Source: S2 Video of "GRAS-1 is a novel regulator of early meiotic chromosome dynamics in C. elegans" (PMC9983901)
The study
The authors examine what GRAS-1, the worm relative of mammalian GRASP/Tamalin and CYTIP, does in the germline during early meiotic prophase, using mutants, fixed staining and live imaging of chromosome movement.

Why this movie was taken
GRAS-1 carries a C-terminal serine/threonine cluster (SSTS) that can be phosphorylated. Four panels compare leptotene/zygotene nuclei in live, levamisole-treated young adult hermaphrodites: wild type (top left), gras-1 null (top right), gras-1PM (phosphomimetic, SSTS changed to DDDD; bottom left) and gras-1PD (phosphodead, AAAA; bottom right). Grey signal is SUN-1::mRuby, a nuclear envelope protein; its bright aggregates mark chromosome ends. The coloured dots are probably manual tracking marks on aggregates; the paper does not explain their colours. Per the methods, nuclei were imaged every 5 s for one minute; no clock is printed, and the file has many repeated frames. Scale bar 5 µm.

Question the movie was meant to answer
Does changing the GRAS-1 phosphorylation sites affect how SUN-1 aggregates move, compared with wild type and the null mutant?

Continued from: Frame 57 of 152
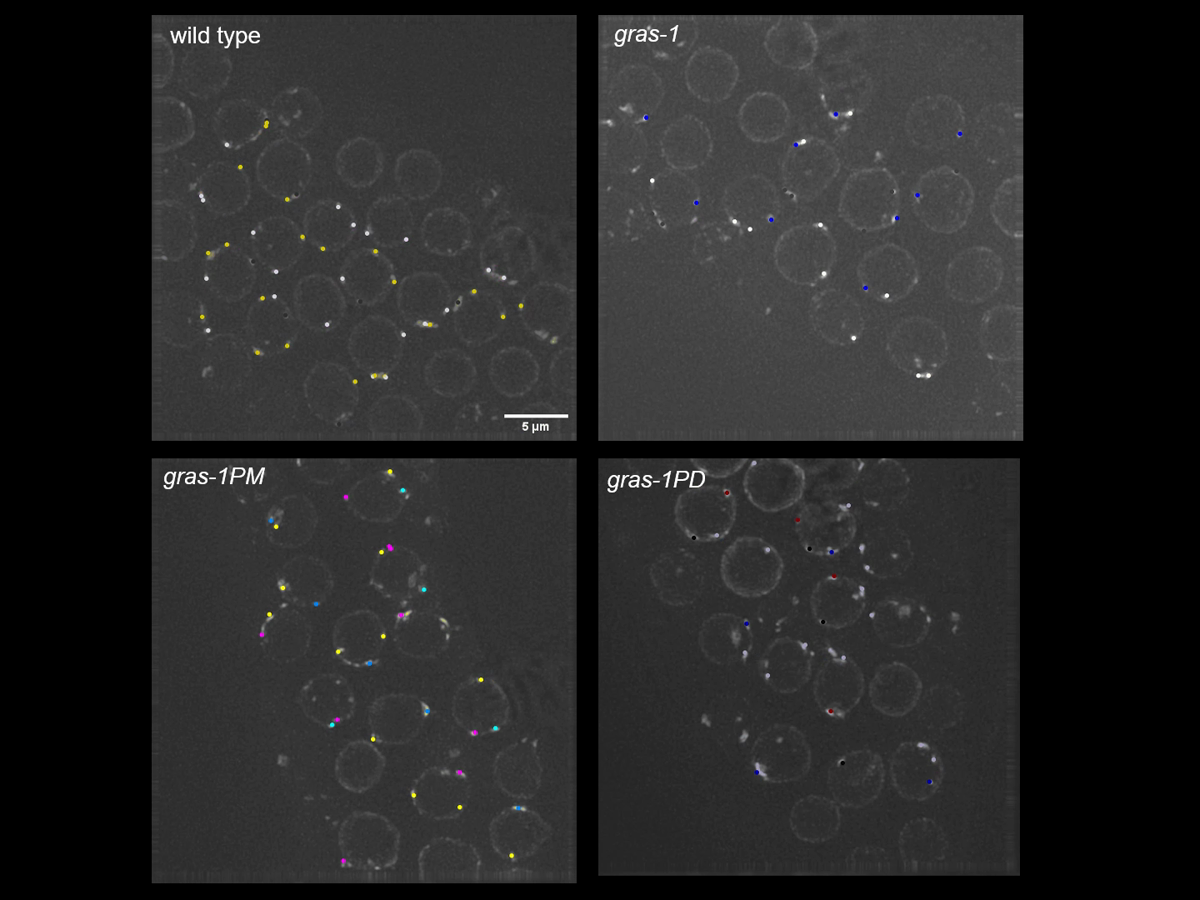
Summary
In early meiosis, chromosome ends attach through SUN-1 and ZYG-12 to cytoplasmic dynein, which pulls them along the nuclear envelope so that homologues can meet. SUN-1 aggregates mark these ends. All four genotypes begin with aggregates on round nuclei (frame 1), and in all four some ends are moving by frame 10, so neither GRAS-1 nor a phosphorylatable cluster is needed to build the link or pull on it. The file holds 13 distinct images before it repeats, matching one minute at 5 s. By frame 18 (about 20 s), ends show bursts, reversals and pauses while the nuclei stay nearly still. By frame 35 (about 40 s), some null and PD ends have moved 3–4 µm, while most wild-type ends remain local. By frames 44–52 (about 50–60 s), single PM and PD ends also make bursts of about 1.5–2 µm, and close neighbours meet and part. The signal dims in every genotype, probably mostly by bleaching. At frame 57 the recording repeats from its start.

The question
The movie answers this partly. By frame 52 a typical visible path spans under about 0.5 µm in wild type, about 1.5 µm or more in the null, and about 1 µm in each phosphosite mutant; overlapping paths were merged, so these are rough. Both mutants contain runs longer than any in wild type, about 2.5 µm in PM and 3.5 µm in PD, among many short paths. The study's companion movie again shows longer paths in the null than in wild type, and short ones in the null after dynein heavy chain RNAi, so the extra motion probably needs dynein. Changing the cluster therefore probably loosens restraint by GRAS-1. If both charge states do so, GRAS-1 may need to cycle between states, or the substitutions may simply damage the protein. The movie cannot rank PM against PD: it shows one field per genotype, selected tracks that come and go, and projected paths. Speeds from many nuclei and worms are needed.

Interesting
1. Null aggregates come within about 1 µm and separate again (frames 18–52). These may be non-homologous encounters, or homologous contacts not yet held by synapsis. Separation alone is not a defect: in earlier wild-type work 71% of coalescences lasted under a minute (PMC2991264). I am confident that they separate, but not why. Labelling one pairing centre, for example with tagged HIM-8 on the X, would show whether homologues part, and how often in wild type.

2. Ends on one nucleus behave differently, with one running while another stays (frames 10–44). Motor engagement may be local, or ends may differ in SUN-1 phosphorylation or pairing state. I am fairly sure of the unevenness, less of the cause. Imaging dynein or microtubules with SUN-1, and partly depleting dynein, would test this.

3. Untracked PM patches join into an arc, compact and spread again (between frames 18 and 52). Several ends may gather and be drawn along one path. Confidence is moderate to low, because focus changes could contribute. Faster three-dimensional imaging with labelled pairing centres, in all four genotypes, would separate grouping from focus.

